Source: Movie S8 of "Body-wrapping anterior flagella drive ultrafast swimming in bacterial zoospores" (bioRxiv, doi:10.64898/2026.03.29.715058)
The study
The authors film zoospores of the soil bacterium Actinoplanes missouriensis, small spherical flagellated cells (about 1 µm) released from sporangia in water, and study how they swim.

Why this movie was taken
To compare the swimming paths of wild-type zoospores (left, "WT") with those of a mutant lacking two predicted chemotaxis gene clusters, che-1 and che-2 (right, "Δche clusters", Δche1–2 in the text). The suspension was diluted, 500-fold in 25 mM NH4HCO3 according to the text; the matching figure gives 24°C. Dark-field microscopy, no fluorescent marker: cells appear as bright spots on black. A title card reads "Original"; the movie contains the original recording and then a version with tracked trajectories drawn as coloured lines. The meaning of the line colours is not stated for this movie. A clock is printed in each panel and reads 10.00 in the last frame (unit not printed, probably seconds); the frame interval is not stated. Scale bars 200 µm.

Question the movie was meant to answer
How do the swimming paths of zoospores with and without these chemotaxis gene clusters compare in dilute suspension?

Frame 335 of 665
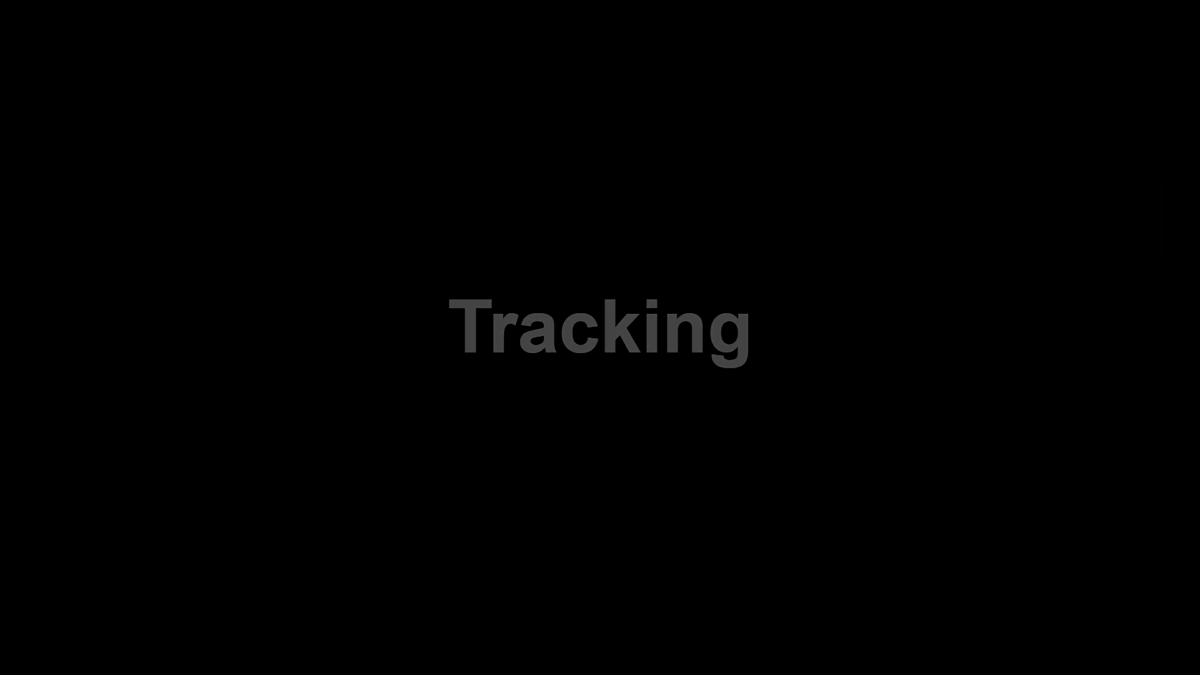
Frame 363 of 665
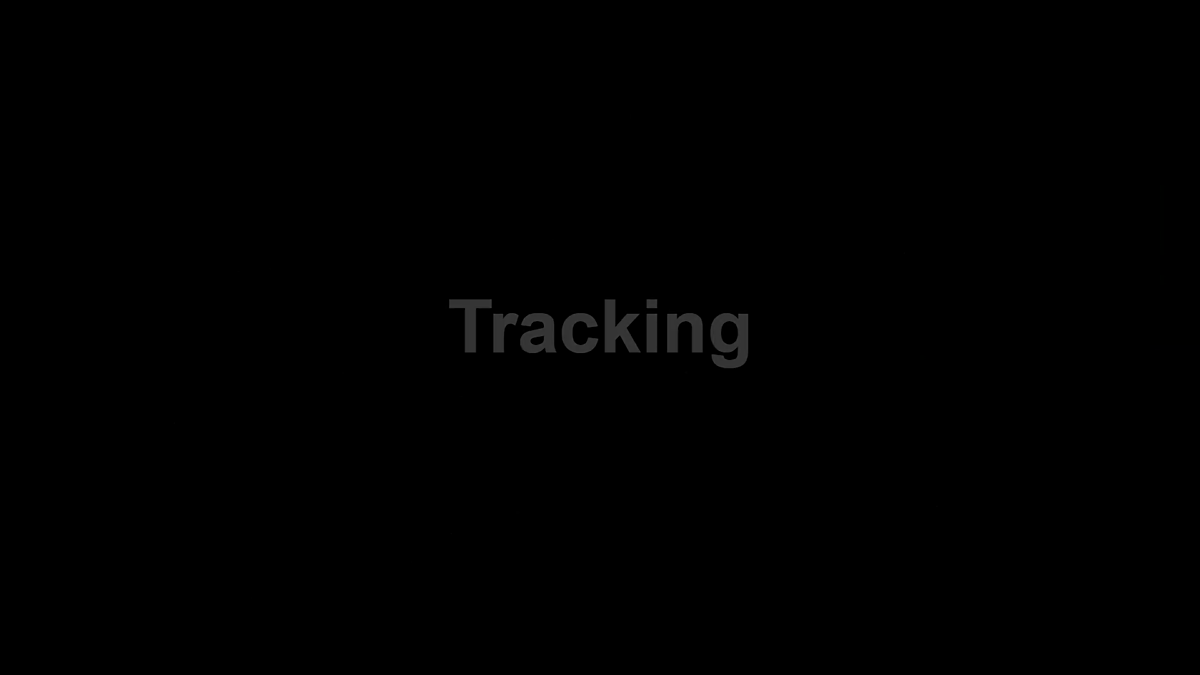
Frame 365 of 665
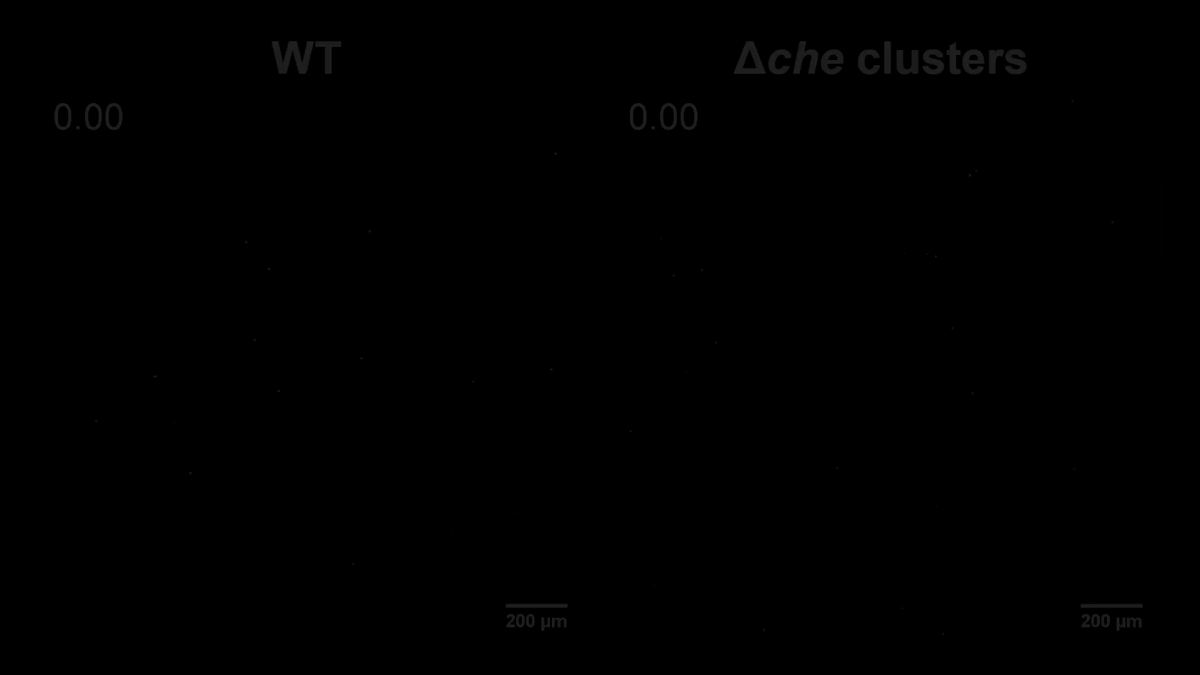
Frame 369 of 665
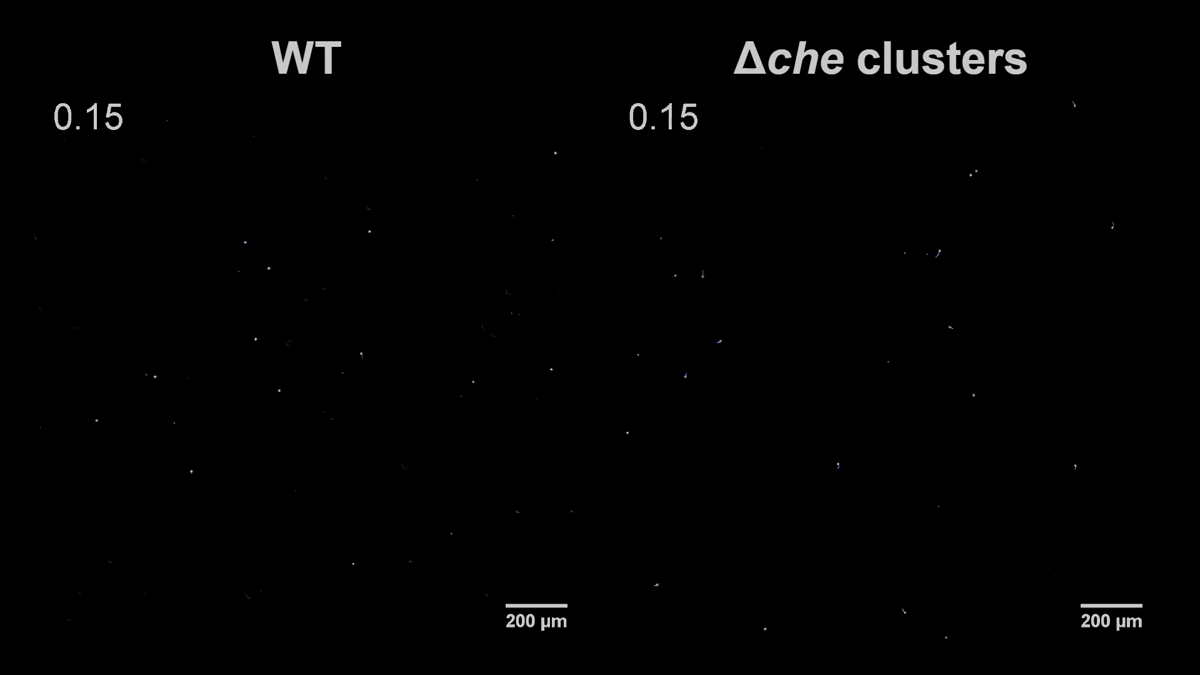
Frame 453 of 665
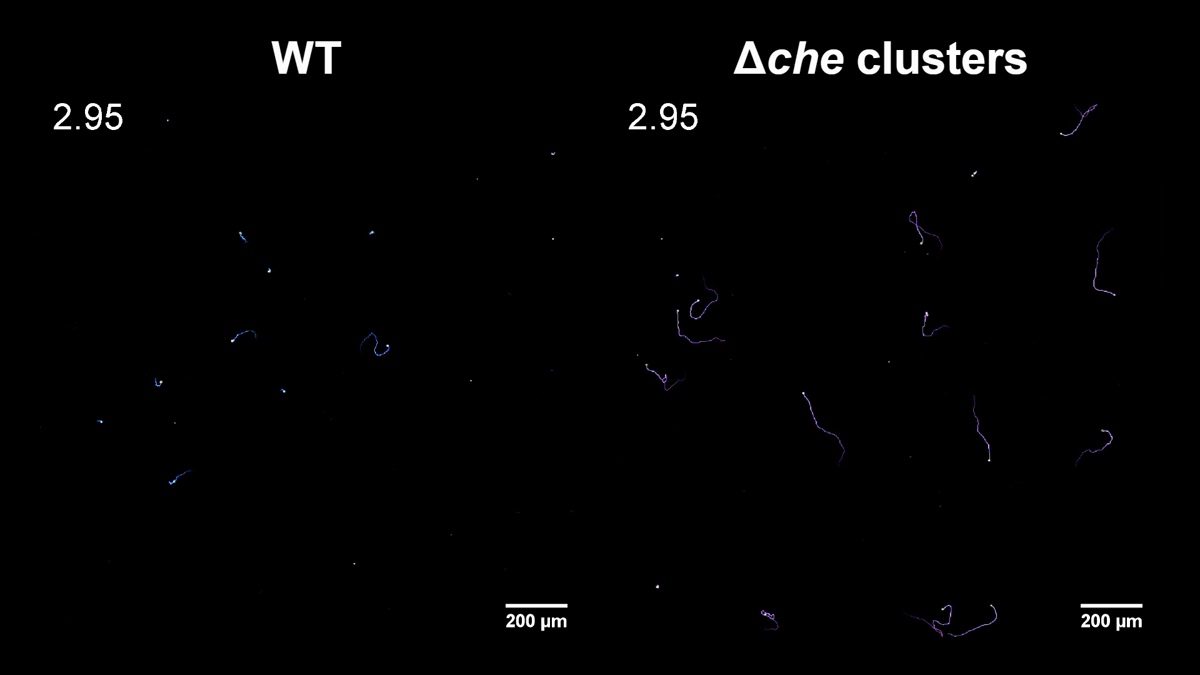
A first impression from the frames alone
A zoospore lacking both che clusters appears to reverse almost exactly along its own path. Seen: between about 0.15 and 0.55 this cell moves a short way to one side. By 1.15 its head lies on the opposite side of its start and the new track overlaps the old one as a narrow braid. It then keeps swimming in the new direction. Known: rotational diffusion bends a path gradually, and a tumble gives scattered angles, while a flagellar motor reversal can send a cell back along its own line. Inference: this motor may be able to reverse without che-1 and che-2, either spontaneously or through other response regulators. Earlier notes recorded bends, loops and U-turns but not this retracing. A collision with the glass or a track link error remains possible.

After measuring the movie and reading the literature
Mutant zoospore's U-turn needs no motor reversal
A tiny spherical bacterium lacking two chemotaxis gene clusters really does slow, turn and come back near its own path, but random rotation of such a small swimmer, flattened by the camera, is expected to give turns like this about as often, so this one event is not evidence of a motor reversal.

Two things could not be tested: the passive rotational diffusion of these cells, and their depth. The cause given here is therefore inferred; the turn and the counts are seen.

The first reader saw a zoospore lacking che-1 and che-2 swim a short way, turn and come back over its track, and inferred that its motor might reverse without these clusters.

The turn is real. In the untracked recording one isolated spot moves right, slows for about 0.2 s (to about 8 µm/s in projection) and leaves in nearly the opposite direction. No visible object lies within 25 µm. The retracing is overstated: the legs overlap within a pixel for about 10 µm, then the return bows 10-13 µm away.

It is not special. In 17 mobile mutant tracks (97.6 cell-seconds) there are 12 turns above 150 degrees, and five close retraces. The turns are not concentrated at stuck objects: 2 of 12 lie near one, against 15% of track points.

The reader assumed that rotational diffusion bends a path only gradually. A bare 1 µm sphere has a Stokes value of 1.24 rad2/s; these tracks give 0.76 (0.58-1.10). Swimmers simulated without any reversal, in a 100 µm slab (assumed depth) and sampled like the video, gave 9.8 turns above 150 degrees and 4.6 retraces at 0.62 rad2/s, and 13.8 and 6.0 at 0.76. Observed: 12 and 5. There is no excess for a motor reversal to explain.

Some measurements go against this. The model at 0.76 makes about twice as many slow sharp turns as seen (10.2, range 7-14, against 5). If flagellar drag lowers true diffusion to 0.4, the model gives 52.7 turns above 60 degrees (44-59) against 77, and an active contribution would be needed. Tracks with reversals have a fitted value of 1.25 against 0.62 in the rest; selection alone makes such a split, but a smaller one.

Movie S3 was meant to show whether flagella trail after a turn. An automatic measure said they lead in six of six mutant turns, but by eye only one is readable. In that one they lead before and after, as the paper states for abrupt reorientations. Three others blur during the turn, which fits motion out of focus.

The paper plots mutant turns above 60 degrees as rare but present (Fig. 4c) and describes no reversal. Brownian loss of heading is established (PMC7478972); delta-cheY E. coli reverse without motor switching when jammed (PMC7326100).

Conclusion, for this cell and these 17 tracks: a real turn, most likely ordinary random rotation seen in projection (about 75%). Active turning and contact with the glass remain open.

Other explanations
(a) Active reorientation with the body turning (loss of synchrony among anterior flagella), ~10%. FOR: excess if true D_r is ~0.4; reversing tracks have high D_r; the authors propose modulation of individual motors. AGAINST: not needed at D_r 0.62-0.76. (b) Che-independent motor reversal that backs the cell along its path, ~7%. FOR: near-180 deg turn with 0.2 s slow phase; che-3 is intact in this strain. AGAINST: no excess of retraces (5 against 4.6-6.0), overlap only ~10 µm, and the one readable labelled mutant turn keeps flagella in front (1 of 1). (c) Contact with the glass, ~7%. FOR: depth unknown. AGAINST: none measured; untested. Collision with visible stuck objects: none within 25 µm and no enrichment (2 of 12). (d) Tracker error <1%: single raw spot.

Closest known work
Nearest for the physics: PMC7478972 (opened), 3D tracking of haloarchaea with rotational Brownian motion, tau=1/(2D_r), as the limit on heading. Same physics; differs in organism, speed and true 3D. Nearest for the claim: PMC7326100 (opened), delta-cheY E. coli reverse without motor switching when jammed. Same: reversal without the switch signal, with a stop. Differs: crowding, rods, near a surface, flagella seen. PMC7010408 (opened in part): magnetotactic cocci with 2.5-5 ms reorientations in 3D; the slow phase here is 0.2 s. PMC4659942 and PMC5711944: abstracts only. The cited che-cluster paper (Kato 2024) was not found or read. Left as new: only the count that mutant A. missouriensis turns match a never-reversing Brownian swimmer at D_r 0.62-0.76.

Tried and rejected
Link error: rejected in raw frames. Collision with visible debris: none near this cell; turns not enriched at static objects, 2 of 12. Constant-speed 2D Brownian swimming: gives almost no slow retraces, but ignores real speed changes. Uniqueness: rejected, 12 turns >150 deg. My own S3 claim '6 of 6 flagella leading': withdrawn after viewing; two cells pass close together in track 16, track 154 may join different cells, tracks 94, 121 and 129 are blurred green blobs, only track 89 is readable. Free-space model only: replaced by a slab test, which changed little. WT is too slow to be a clean control (2 turns >150 deg in 61.5 cell-seconds). Only every second file frame was available, and fade-in frames had to be rescaled.

